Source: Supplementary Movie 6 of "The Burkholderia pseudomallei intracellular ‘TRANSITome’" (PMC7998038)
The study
The authors profile gene expression in single Burkholderia pseudomallei bacteria at different stages of infecting host cells, then delete genes of unknown function and test how the mutants behave in cultured cells and in mice.

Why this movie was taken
It compares monolayers of RAW264.7 mouse macrophages infected with two bacterial strains. Left panel: wild-type B. pseudomallei (strain 1026b). Right panel: a mutant lacking BPSS1818, a gene for a predicted inner membrane protein. Imaging is bright field, with no fluorescent marker. By the general live-imaging method, cells on glass-bottom plates were infected at 10 bacteria per cell for 1 h, washed, and kept in medium with amikacin and kanamycin, at 37 °C and 5% CO2. One frame was taken every 5 min, stated as for 24 h; the file has about 251 distinct frames, so the exact time span is unsure. No clock or scale bar is visible in the first and last frames.

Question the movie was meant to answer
How do the shape and arrangement of the host cells change over the course of infection, and do the two panels differ?

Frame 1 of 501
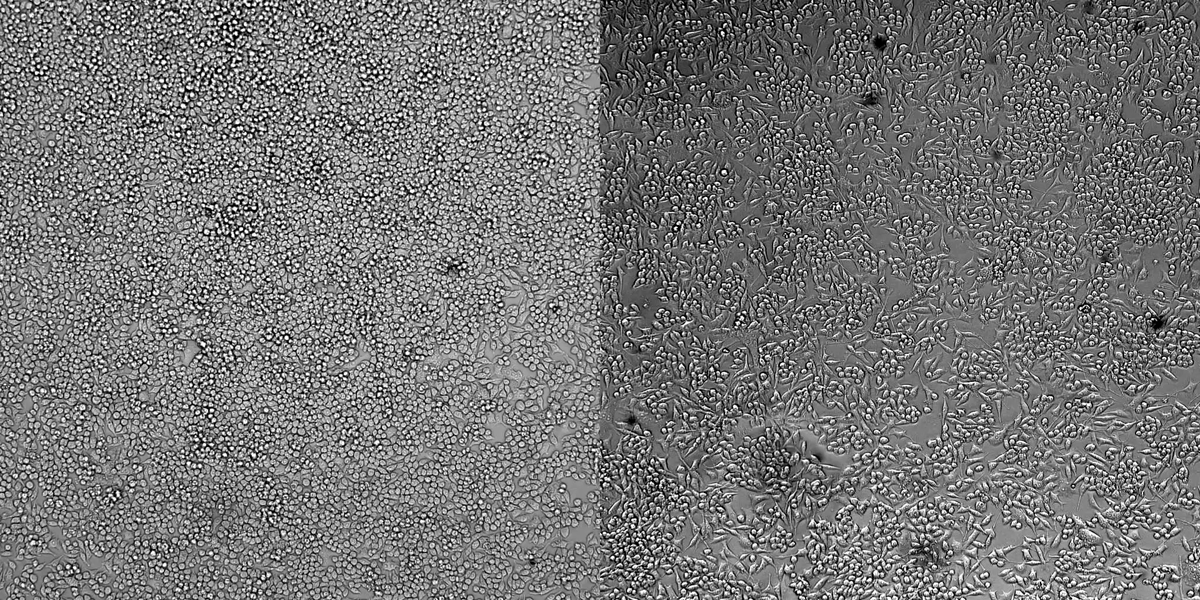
RAW264.7 macrophages are adherent phagocytes that normally engulf and digest bacteria, and here they serve as the niche for a pathogen that survives engulfment. From other work, B. pseudomallei breaks out of the phagosome using a type III secretion system, multiplies in the cytosol, and polymerises host actin through BimA, which lets it move up to neighbouring cells. A type VI secretion system then drives fusion of the host membranes, so infected cells merge into multinucleated giant cells (PMC6335564). Because amikacin and kanamycin mainly kill bacteria outside cells, spread should depend largely on this direct cell-to-cell route. The comparison asks whether losing BPSS1818, a predicted inner membrane protein, alters that course.

At the start, both monolayers consist mostly of separate cells with distinct borders, but a few small giant cells probably exist already. Among the mutant-infected macrophages, an oval, stippled body two to three cells long and a few stippled, border-free patches stand out; the wild-type-infected layer has one or two similar small patches near its sparser side. They could be early fusions, or multinucleate cells unrelated to infection. I see no plaques of lysis, and the bacteria cannot be resolved. The macrophages given wild-type bacteria are packed nearly to confluence and mostly rounded. Those given the mutant are sparser, roughly two-thirds as many by a rough count, and many are spindle-shaped with bare substrate between them. That difference probably reflects seeding density and spreading room rather than bacterial genotype, and fewer contacts could by themselves slow fusion.

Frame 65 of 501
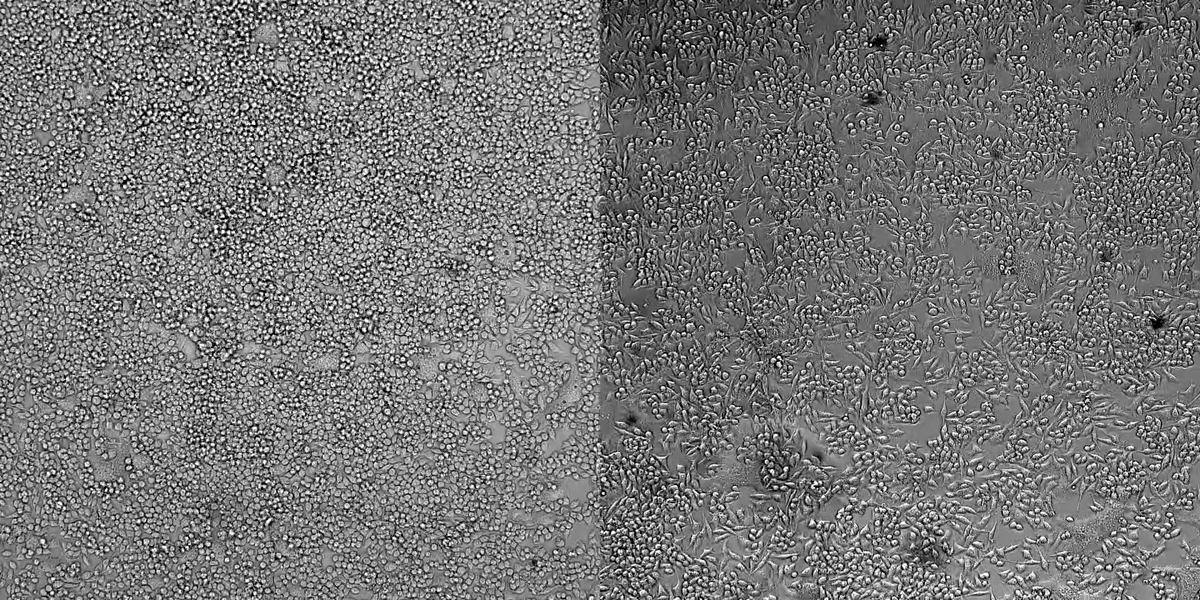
In both monolayers, macrophages are probably fusing into multinucleated giant cells at a few scattered sites, while most remain separate. Among the crowded wild-type-infected cells, a small stippled patch near the sparser side grew from the start, and one at the top edge and others elsewhere appeared soon after. Several are now many cells wide and lack internal cell borders. Their stippled interior, unlike the smooth bare gaps nearby, fits pooled cytoplasm with many nuclei better than exposed substrate. Local detachment or lysis could still explain the smoother ones.

The mutant-infected macrophages also form broad, flat, stippled patches. The oval body and the other patches present at the start widened and took in cells around them, and another patch formed beside the dense clump. If these are syncytia, BPSS1818 is not strictly required for fusion. Scattered foci suggest that a few infected cells each recruit their neighbours, as expected for contact-dependent spread. The different cell densities still prevent a fair comparison of rates.

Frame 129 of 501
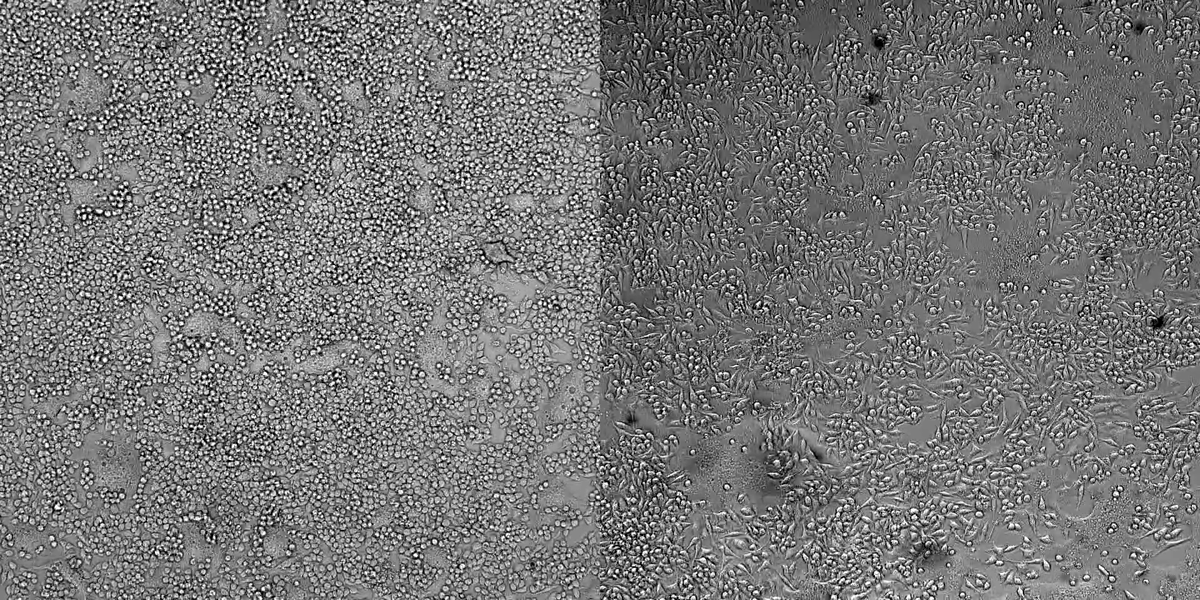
Fusion is now spreading outward from the early foci, and new foci are appearing, in both monolayers. Among wild-type-infected macrophages, a border-free patch only a few cells wide near the middle of the crowded zone enlarged stepwise into an irregular area, and others opened where cells had been separate. Patches in the lower half have lengthened and partly joined. This gradual growth, with stippled interiors that persist, supports syncytia taking in neighbours one after another. One small giant cell beside the gap at the sparser side behaves differently: its borders drew in between sharp corners and darkened progressively from about frame 93, so contraction has probably begun there while other foci still grow. Rounded cells crowd many patch edges, possibly as the next to fuse or as cells losing adhesion.

The mutant-infected macrophages lost their separate outlines over a broad area near the upper far corner, as the patch already there enlarged into a flat sheet dotted with probable nuclei. A second patch in the centre of the layer and the one beside the dense clump also grew. This strengthens the case that bacteria lacking BPSS1818 can still drive fusion and spread. The mutant's patches look at least as wide, though flatter spreading in the sparser layer could contribute.

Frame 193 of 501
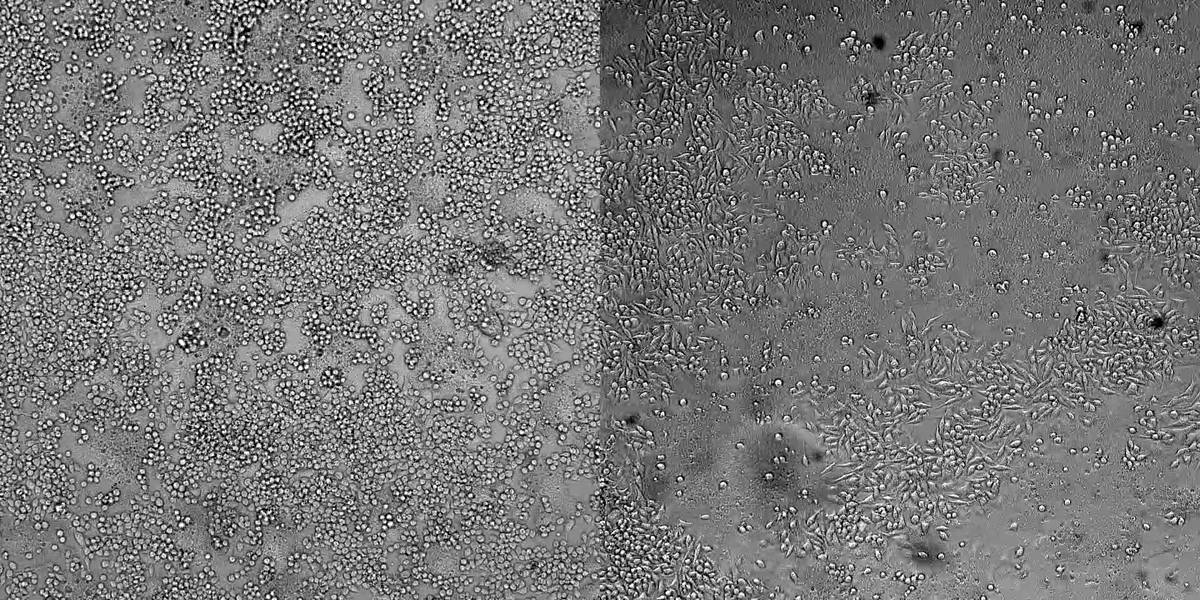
Fusion now dominates the mutant-infected monolayer. The fused sheet at the upper far corner, separate foci in the centre and the areas around the lower clump each widened until they met, so separate spindle-shaped macrophages survive mainly along one side and in a diagonal band. This merging of several foci fits contact-dependent spread from many starting points rather than a single advancing front. The sheet's fine stippling fits pooled cytoplasm and nuclei, although lysed cell remnants could look similar. Scattered round, bright cells on it may be unfused or dying. The clump's cells have largely gone while its blurred shadow remains, so the shadow was probably not dense cells.

The wild-type-infected macrophages instead break into rounded clusters as stippled patches persist between them and gather dark granules or vacuoles. The first giant cells are already failing there. The small contracted one beside the gap lost its sharp, dark edges abruptly between frames 149 and 157, leaving a dark granular body in place, which suggests membrane rupture. Its neighbour drew in between frames 133 and 141 and then slowly paled inside a rim. Beside the darkest cluster, an opening lengthened into a smooth gap, either bare substrate or thin cytoplasm. Deleting BPSS1818 clearly has not blocked fusion here, but different density and starting shape still confound rate.

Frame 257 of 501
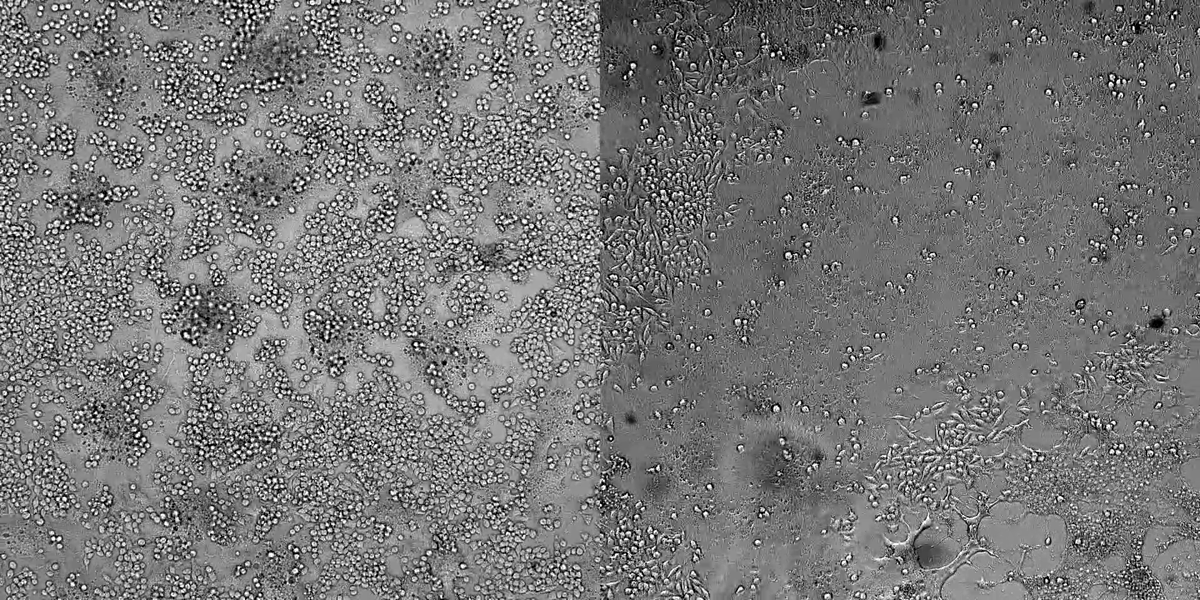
In the mutant-infected monolayer, fusion has consumed most of the remaining separate macrophages, and part of the fused sheet is now failing. Spindle cells in the upper centre and the diagonal band disappeared progressively, leaving mainly a side strip and a lower remnant. In the lower corner, around mid-interval, smooth holes with sharp, curved edges opened abruptly and thick strands stood out beside them. The sheet left between the holes then turned coarsely granular, and by the end of the interval it had almost stopped moving. Such edges suggest a continuous layer tearing and retracting under tension, strengthening the syncytium reading there; the later stillness suggests that this part has died or lost its contractility. Membrane damage and cytoskeletal collapse are probable causes, but not visible ones. Faint round holes have just appeared near the top of the sheet as well.

The wild-type-infected macrophages instead gather into several dark, granular foci, each ringed or covered by rounded cells, as smooth gaps widen around them. One focus near the middle compacted early, then persisted. These are probably contracting, vacuolating syncytia, though aggregates of dying cells could look similar. Thus fusion without BPSS1818 still appears to end in monolayer destruction, in a different form that density could explain.

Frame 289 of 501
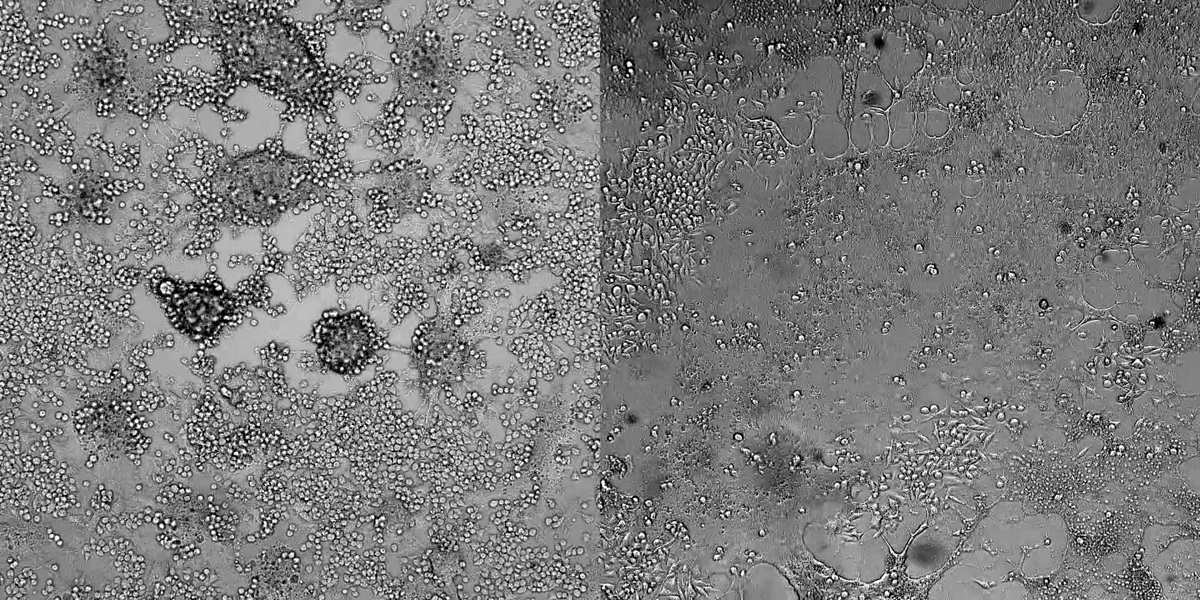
The large giant cells among the wild-type-infected macrophages are now collapsing one after another. The focus left of centre pulled in first, becoming a dense, dark mass within a few recorded frames. Its neighbour then rounded into a compact ball, and the two foci above began retracting last, baring smooth substrate with sharp edges. Taut strands join the masses to surrounding cells, suggesting cytoplasm contracting as adhesions fail. Tension through these links might help trigger the next collapse, though independent foci reaching the same stage could give this sequence. Since this retraction exposes cleaner, brighter substrate, much of the smooth gap around these foci was probably thin syncytial cytoplasm.

The mutant-infected sheet is failing at a second site: the rounded holes in its upper part widened and multiplied into a row, while smaller tears appeared along its far side and lower edge. Both layers thus lose integrity by retraction, as perforation here and balling up there. Adhesion or density could explain that difference as readily as BPSS1818.

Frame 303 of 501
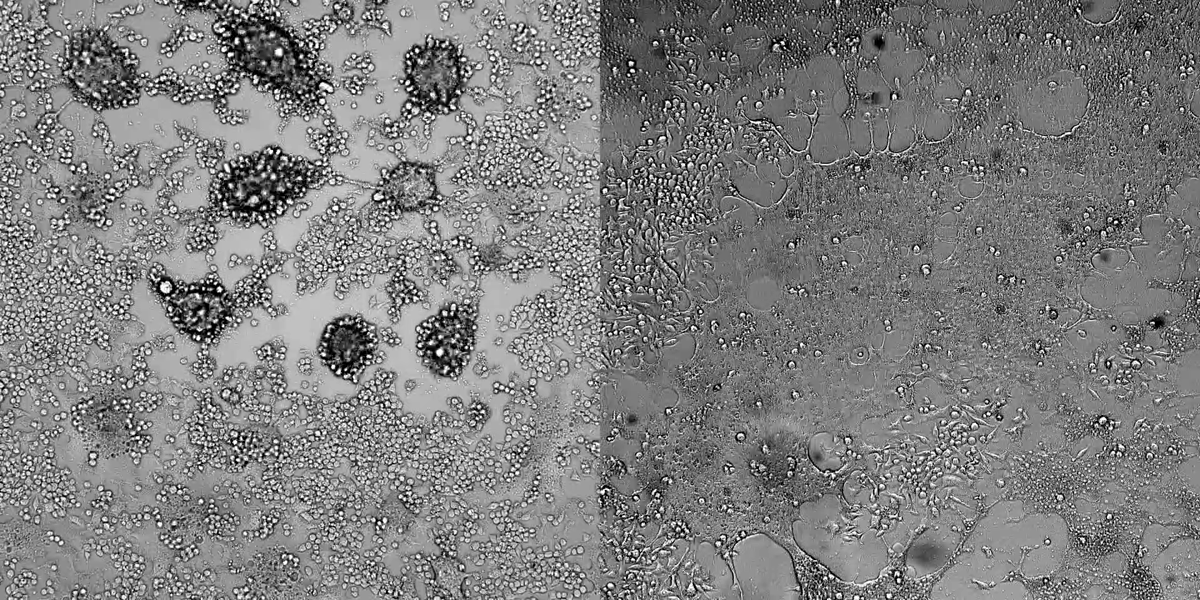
Collapse has spread through most of the giant cells at the centre and top of the wild-type-infected layer, in roughly 35 minutes if images were 5 minutes apart. The large central giant cell first drew in its margins, then thickened into a dense mass with bright bumps around its rim, either blebs or attached rounded cells. The top and lower-right foci contracted over the same period; the upper-left and the small one beside the central mass rounded later. The strand joining the compact ball to its neighbour disappeared as that neighbour condensed, while the one to the small focus stayed taut. Tension could therefore help pull syncytia loose, but near-simultaneous collapse elsewhere fits a shared stage of infection equally well. Foci nearer the left side and bottom remain flat.

The mutant-infected syncytium keeps perforating without balling up: the upper holes widen and merge as the bridges between them thin, and new round holes open beside them and near the lower clump. Most of the sheet still adheres, so its destruction is more gradual here, though that alone cannot be assigned to BPSS1818.

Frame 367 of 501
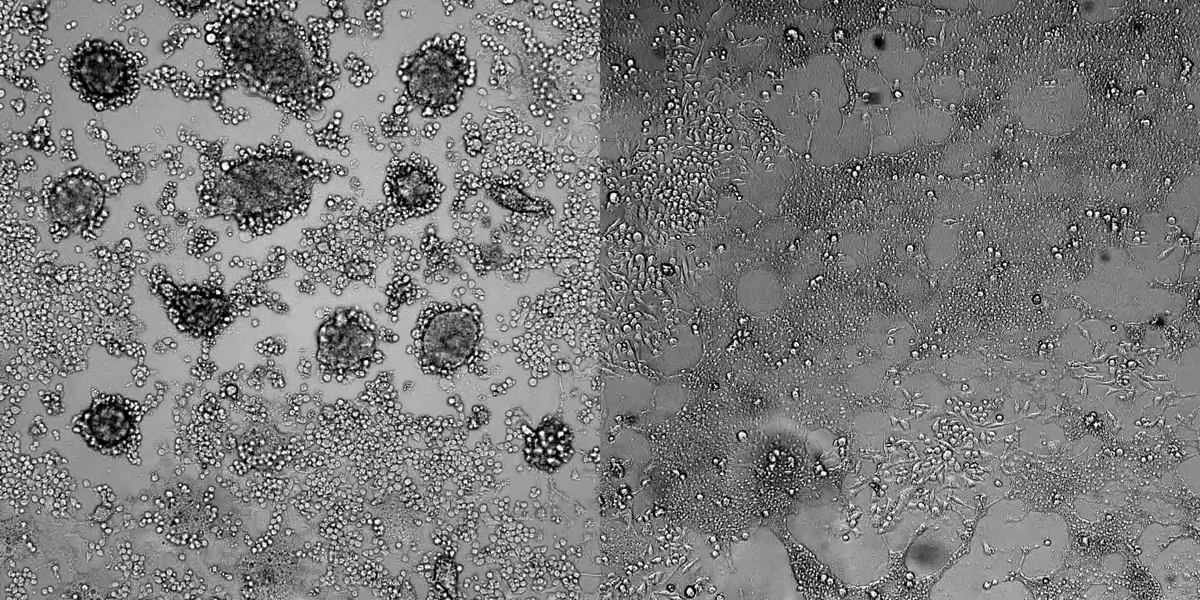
The giant cells in the wild-type-infected layer appear to pass from contraction into swelling. The left-side focus balled up first, then the lower-left one and lastly one near the lower-right edge. These separate foci collapsed well after the central group, which favours each reaching a critical infection stage over one collapse pulling loose the next. Older masses then paled and expanded slightly while most kept a rim: the lower-right neighbour first, then the left-side focus, the central mass and finally the compact ball. The top mass began to lose its sharp edges at the end of the interval, probably an early sign of rupture. The left-of-centre and top-left masses stayed dense. A leaky membrane admitting water could explain the paling, though relaxing contractility could too.

The mutant-infected syncytium shut down region by region. A pulse of rearrangement passed through the half away from the spindle strip (about frame 307), then the centre, and reached the strip about an hour later (frames 327 to 331), and most of the sheet was nearly still after it. Where the pulse arrived beside the strip, the bright hole edges vanished within a few images and the holes stopped growing. Spindle cells alongside kept their contrast and kept moving, which argues against a focus shift. Such spread suggests one connected cytoplasm losing membrane integrity or contractility progressively, probably lysis in place. Without a death marker, neither lysis is proven.

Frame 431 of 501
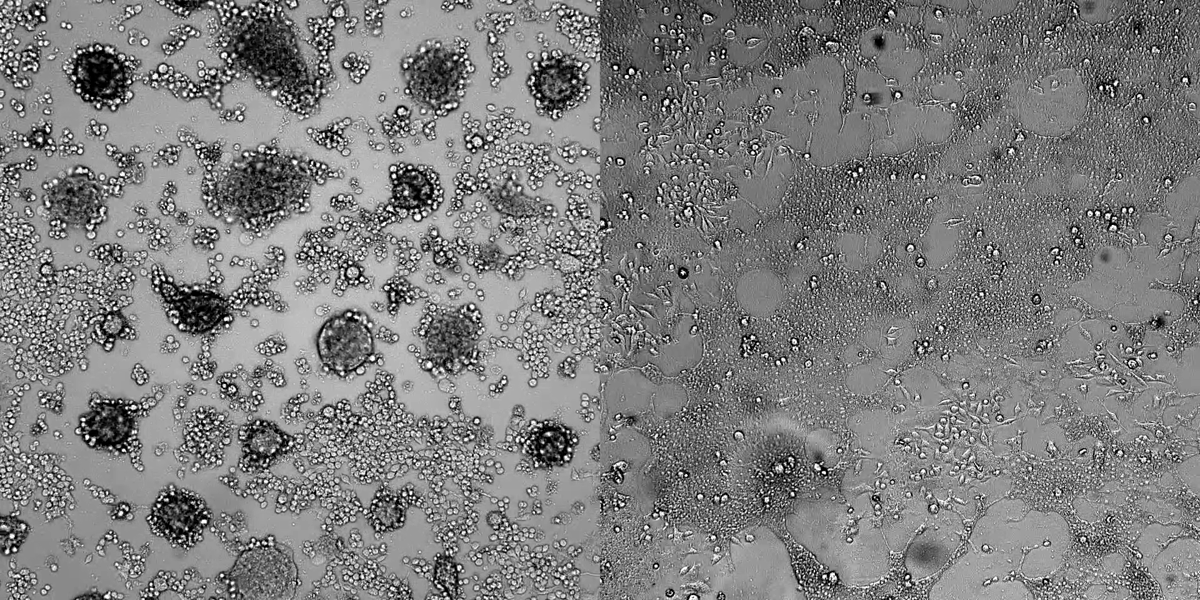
The giant cells of the wild-type-infected layer appear to fail in two steps, swelling and then rupture, while younger foci are still contracting. The top mass and the lower-right neighbour lost their sharp rims first, followed by the mass right of the top one, the left-side one and the central one, all by about frame 400, each leaving a granular body. Late in the interval, a spindle-shaped giant cell abruptly lost its edge contrast but largely kept its footprint while cells around it stayed sharp, which favours membrane rupture over relaxation or a focus shift. The compact ball is paler but still bounded by a smooth rim, so paling probably marks swelling that precedes rupture. Foci near the bottom balled up first and the top-right one later, again suggesting independent timing.

In the mutant-infected layer, holes barely changed, as expected if the sheet no longer pulls on their edges. Spindle macrophages in the side strip dwindled, through late fusion or death; a smaller group persists near the clump.

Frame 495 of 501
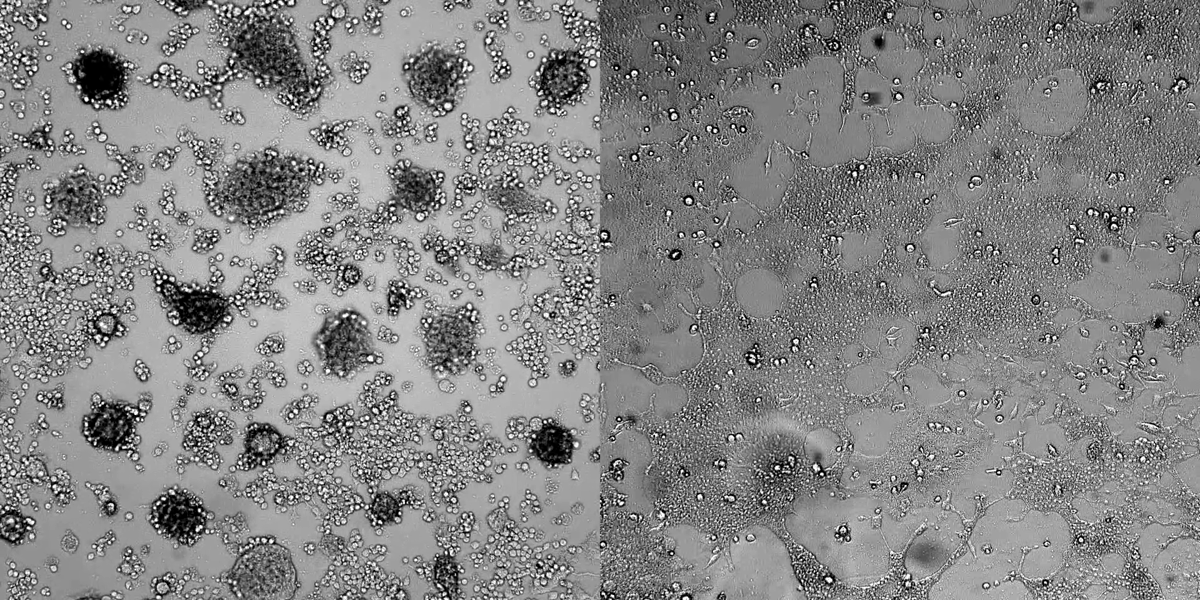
The remaining giant cells in the wild-type-infected layer keep failing individually, and two more now follow the swelling-then-rupture course. The compact ball lost its smooth rim first, at about frame 443, leaving a darker granular body. The small focus beside the central mass paled inside a bright rim, then turned granular at about frame 467. This supports the idea that paling precedes rupture, probably as a damaged membrane admits water before failing. The top-right one paled more slowly and still keeps a dark rim. The top-left mass instead darkened further, the lower-right edge one stayed dense, and so did the mass left of centre, the first large syncytium to ball up. Time since contraction therefore does not by itself set when a syncytium swells. Many rounded, separate macrophages persist between them; their viability is unknown.

In the mutant-infected layer, most of the last spindle macrophages vanished from the side strip and from the lower group, leaving stippled sheet, scattered round cells and a few elongated ones that still move. Late fusion and rounding death probably both contribute. Holes stayed fixed, consistent with a sheet that no longer contracts. Losing BPSS1818 did not prevent near-complete fusion here, but unequal densities leave any effect on rate or mode of collapse unresolved.

